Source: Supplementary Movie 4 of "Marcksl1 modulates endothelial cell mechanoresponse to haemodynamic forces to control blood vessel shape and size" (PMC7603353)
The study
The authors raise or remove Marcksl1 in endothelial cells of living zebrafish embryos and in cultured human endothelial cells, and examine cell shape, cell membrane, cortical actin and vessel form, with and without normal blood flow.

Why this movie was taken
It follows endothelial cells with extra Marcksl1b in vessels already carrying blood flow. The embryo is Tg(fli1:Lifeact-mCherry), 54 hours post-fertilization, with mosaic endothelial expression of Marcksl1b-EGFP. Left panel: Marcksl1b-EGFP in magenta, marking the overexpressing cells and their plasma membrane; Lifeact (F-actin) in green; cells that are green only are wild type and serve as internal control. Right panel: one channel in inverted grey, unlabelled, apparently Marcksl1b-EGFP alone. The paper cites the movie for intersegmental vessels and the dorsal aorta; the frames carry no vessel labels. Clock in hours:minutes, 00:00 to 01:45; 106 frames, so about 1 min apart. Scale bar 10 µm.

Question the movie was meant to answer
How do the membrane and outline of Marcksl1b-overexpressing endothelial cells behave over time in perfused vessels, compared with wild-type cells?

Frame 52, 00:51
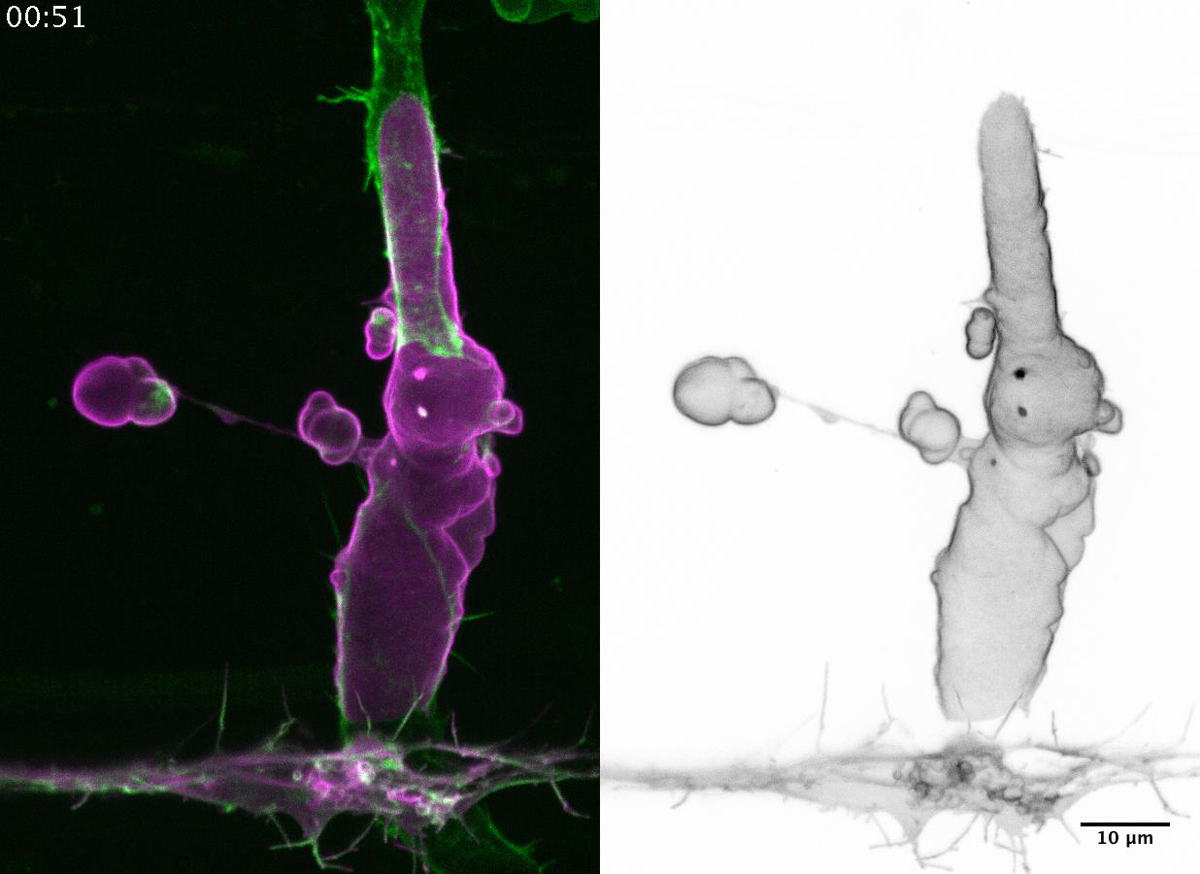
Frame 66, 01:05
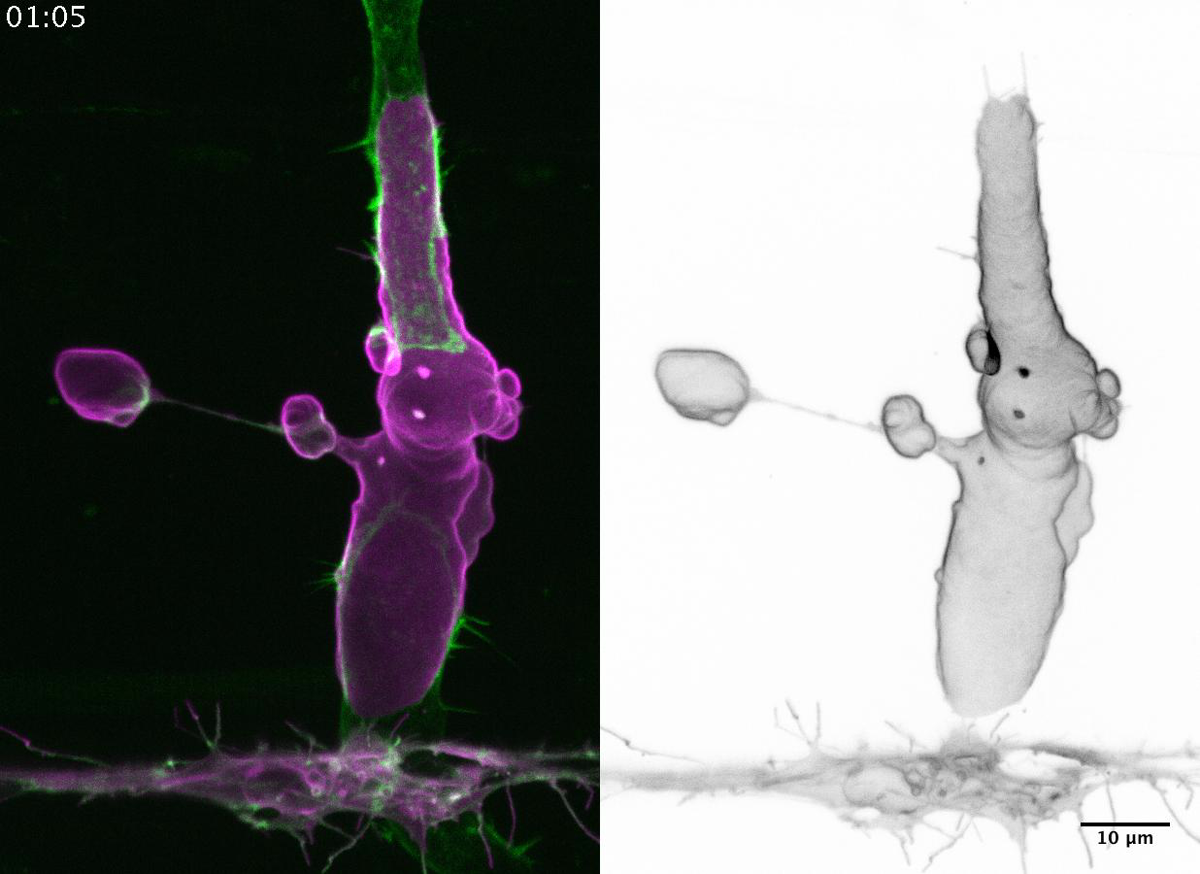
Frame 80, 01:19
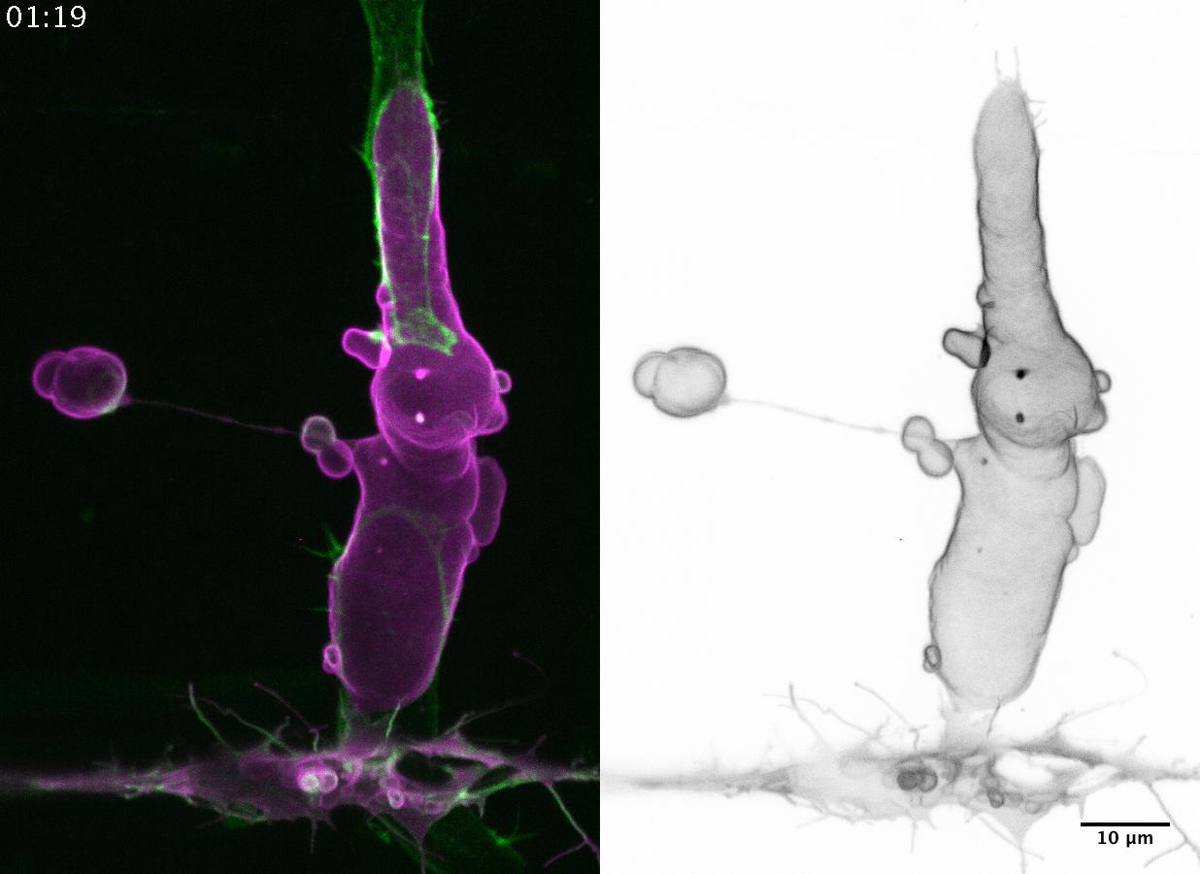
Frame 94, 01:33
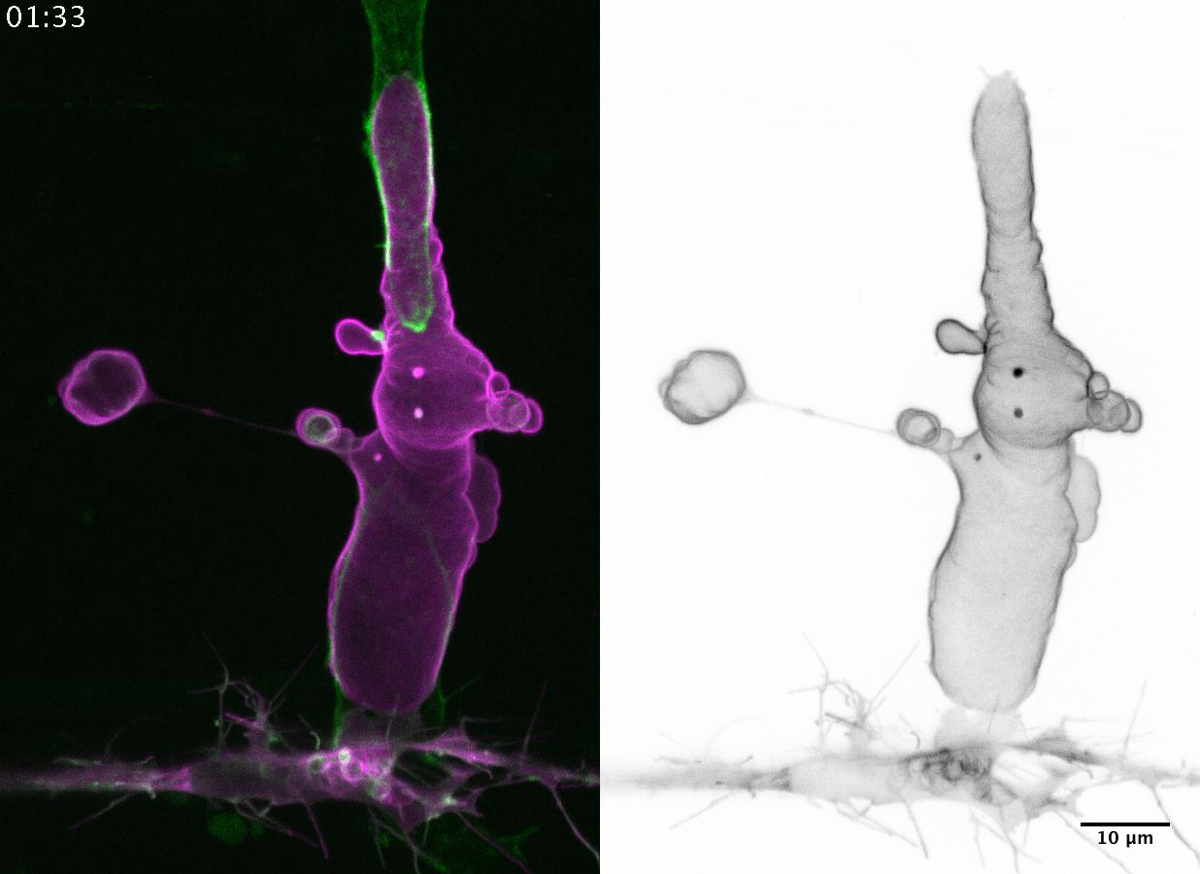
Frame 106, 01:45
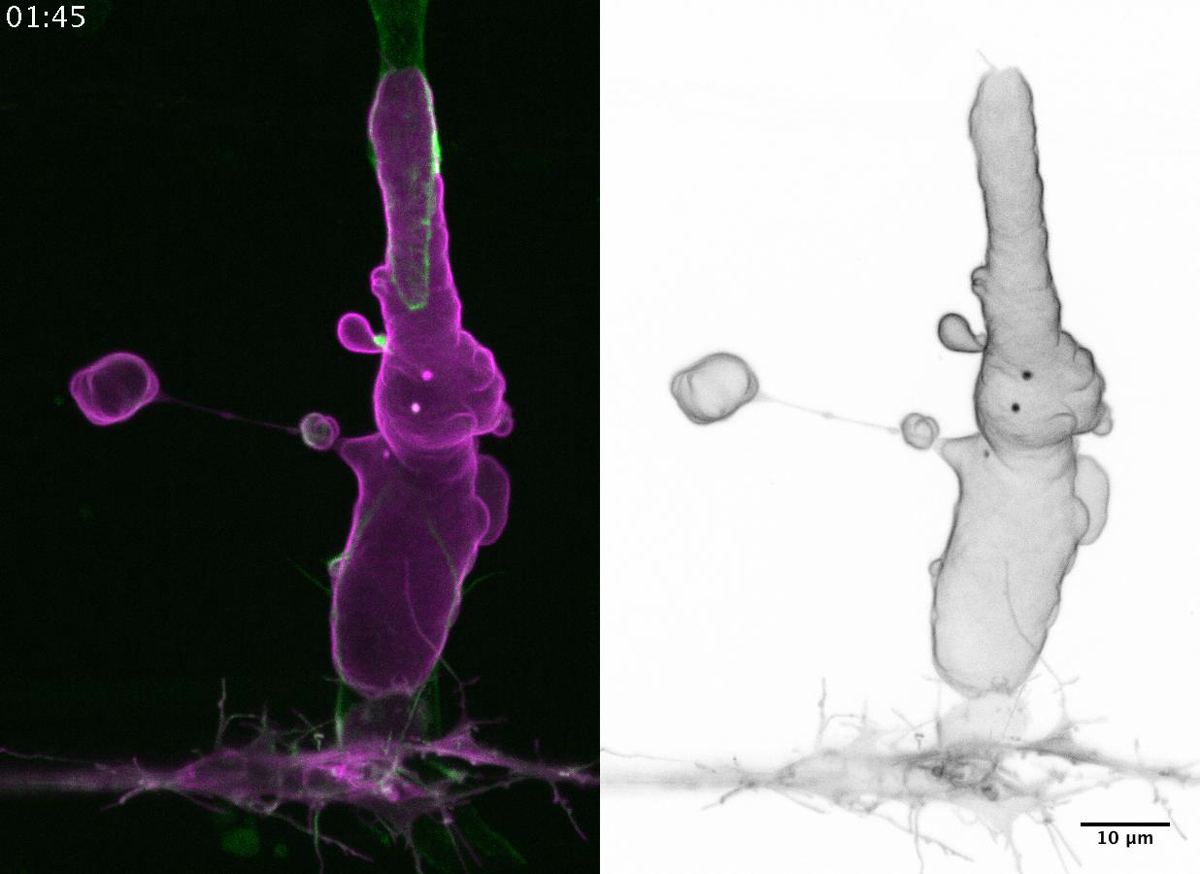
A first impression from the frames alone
A recurring bleb becomes a bead on the tether, a possible origin of stalked balloons. Seen: the bleb that appears at 00:48-00:49 flattens into a broad cone at 00:54, 01:00 and 01:08-01:09. In the later sampled frames it does not return to that open cone. It sits beyond a narrow link, becomes two-lobed, and ends as a bead of about 4 µm on the tether. Inference: repeated squeezing may progressively narrow the link to the cell, so an ordinary reversible bleb is captured as a tethered compartment. The existing balloons formed before imaging, so their origin is unknown and this offers one testable route.

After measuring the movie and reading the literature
Vessel bleb may get cut off, tethered
In one zebrafish vessel cell carrying extra Marcksl1b, a bleb that swelled and shrank became a steadier bead on a thread, and one dye-filled balloon in another movie lost its dye faster than the vessel after its neck disappeared from view, so some blebs may be cut off from the bloodstream, although this was not tested directly.

Sealing of the bleb was not tested directly: that needs 3D views of the neck and bleaching of a lumen dye in the bead, and the movie has neither. What follows rests on one bead here and one dextran-filled balloon elsewhere.

The first reader saw a bleb at the foot of a tether flatten three times into a cone, stop doing so, and end as a bead. Frame-by-frame viewing confirms the sequence. It corrects one step. In all three cone episodes the inner end of the cone is a closed, rounded outline lying over the vessel, and the overlapping greys roughly add, as they do where two separate lobes cross. The cone therefore does not show a wide mouth. Nor does the link narrow steadily: about 3 µm at frame 50, about 5 µm at frame 71.

The behaviour does change. To about frame 75 the bleb halves and doubles within minutes, so fluid must pass through a neck. At 76-101 it averages 28 µm² with a median step of 4% instead of 13%. It is not constant: the area dips to 21 at frame 94 and recovers, in frames where overlap makes the cut uncertain, and it shrinks to 18.5 by frame 106. A distal balloon is steadier. From about frame 78 only a pale web joins bead and shoulder, and new shoulder blebs press on the bead without visibly merging. Tether actin falls over frames 70-75, but membrane signal falls too, so a pulling role is untested.

Stalked balloons appear in 3 of 4 other movies. In Movies 2 and 7 a bleb is seen becoming one, and in both it later comes back, so tethering can reverse. In Movie 5 the dextran ratio of balloon to vessel holds near 0.8 while a neck is visible, then falls to 0.51, while the vessel loses 9%. That is expected without resupply, but it is one balloon with no open-bleb control.

I favour reduced exchange with the lumen (about 60%), with complete closure less likely (about 30%). A narrow open neck remains a serious rival. Repeated squeezing as cause is not supported.

The source paper shows these balloons in Fig. 5d, reports persistent blebs and basal myosin, and draws an open neck. Tethered release is known for blebbisomes, and closed-off vacuoles were proposed for inverse blebs without clear evidence. What is left is a small, testable lead.

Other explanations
1. Persistent bleb with a narrow but still open neck, as the source paper draws. For: a thin neck is below what a projection shows; the area dip and recovery at 87-98; shrinkage at 101-106. Against: no large swings like those before 75; dextran loss in the one Movie 5 balloon. About 30%.
2. Projection only: the bead lies beside the tether, widely joined to the vessel in depth. For: overlap with the vessel is real in the cone frames. Against: at 97-106 only a pale web crosses the gap. About 5%.
3. Tether actin pulls the bleb into a cone and strands it when the pull stops (a cause, compatible with the favoured reading). For: Lifeact is high at 62-73 and low from 75. Against: only 22-23 at frames 54-55 and 21.5 at 61, no higher than at 40-47 when no bleb was there; EGFP falls too. Untested; about 20%.
4. Ordinary slow retraction of the bleb. For: shrinkage at 101-106. Against: stays off the shoulder from 97. About 10%.
5. Imaging artefact: no duplicated frames. Under 3%.

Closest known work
Nearest: PMC7603353 (source, opened): same blebs, persistence, dextran filling and open-neck drawing. Left as new: the switch from large swings to a steadier tethered bead (1 bead), and dextran falling after the neck is lost from view (1 balloon).
PMC9944300 (opened at a keyword passage): inverse-bleb model of giant vacuoles. It suggests actin pinching may make closed-off vacuoles, and says clear evidence was lacking. Same idea, different endothelium and a model, not an observation.
PMC11906356 (opened at keyword passages): blebbisomes stay joined by a membrane nanotube before release, with myosin IIB needed; also mentions pinching of large oncosomes from blebs. Same tethered geometry; cultured cells and no lumen.
PMC10110397 (opened): kugeln on brain vessels, described as not driven by flow. The original kugel paper PMC6680135 could not be read.
PMC4632591 (not opened, abstract): model of bleb retraction.

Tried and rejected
The cone as a wide opening: not supported, because outlines cross and greys add. Steady narrowing of the link: not found. Strictly constant bead area: not found (20.9-32.2 µm² at 76-101, then 18.5). Automatic cuts failed in overlapping frames and were replaced by hand-placed cuts, which are less objective. The first tether-actin window caught the bleb and was moved outward. Gradual bleaching alone as the cause of the actin drop: unlikely, as the fall happens over about five frames, but thinning of the tether contributes.

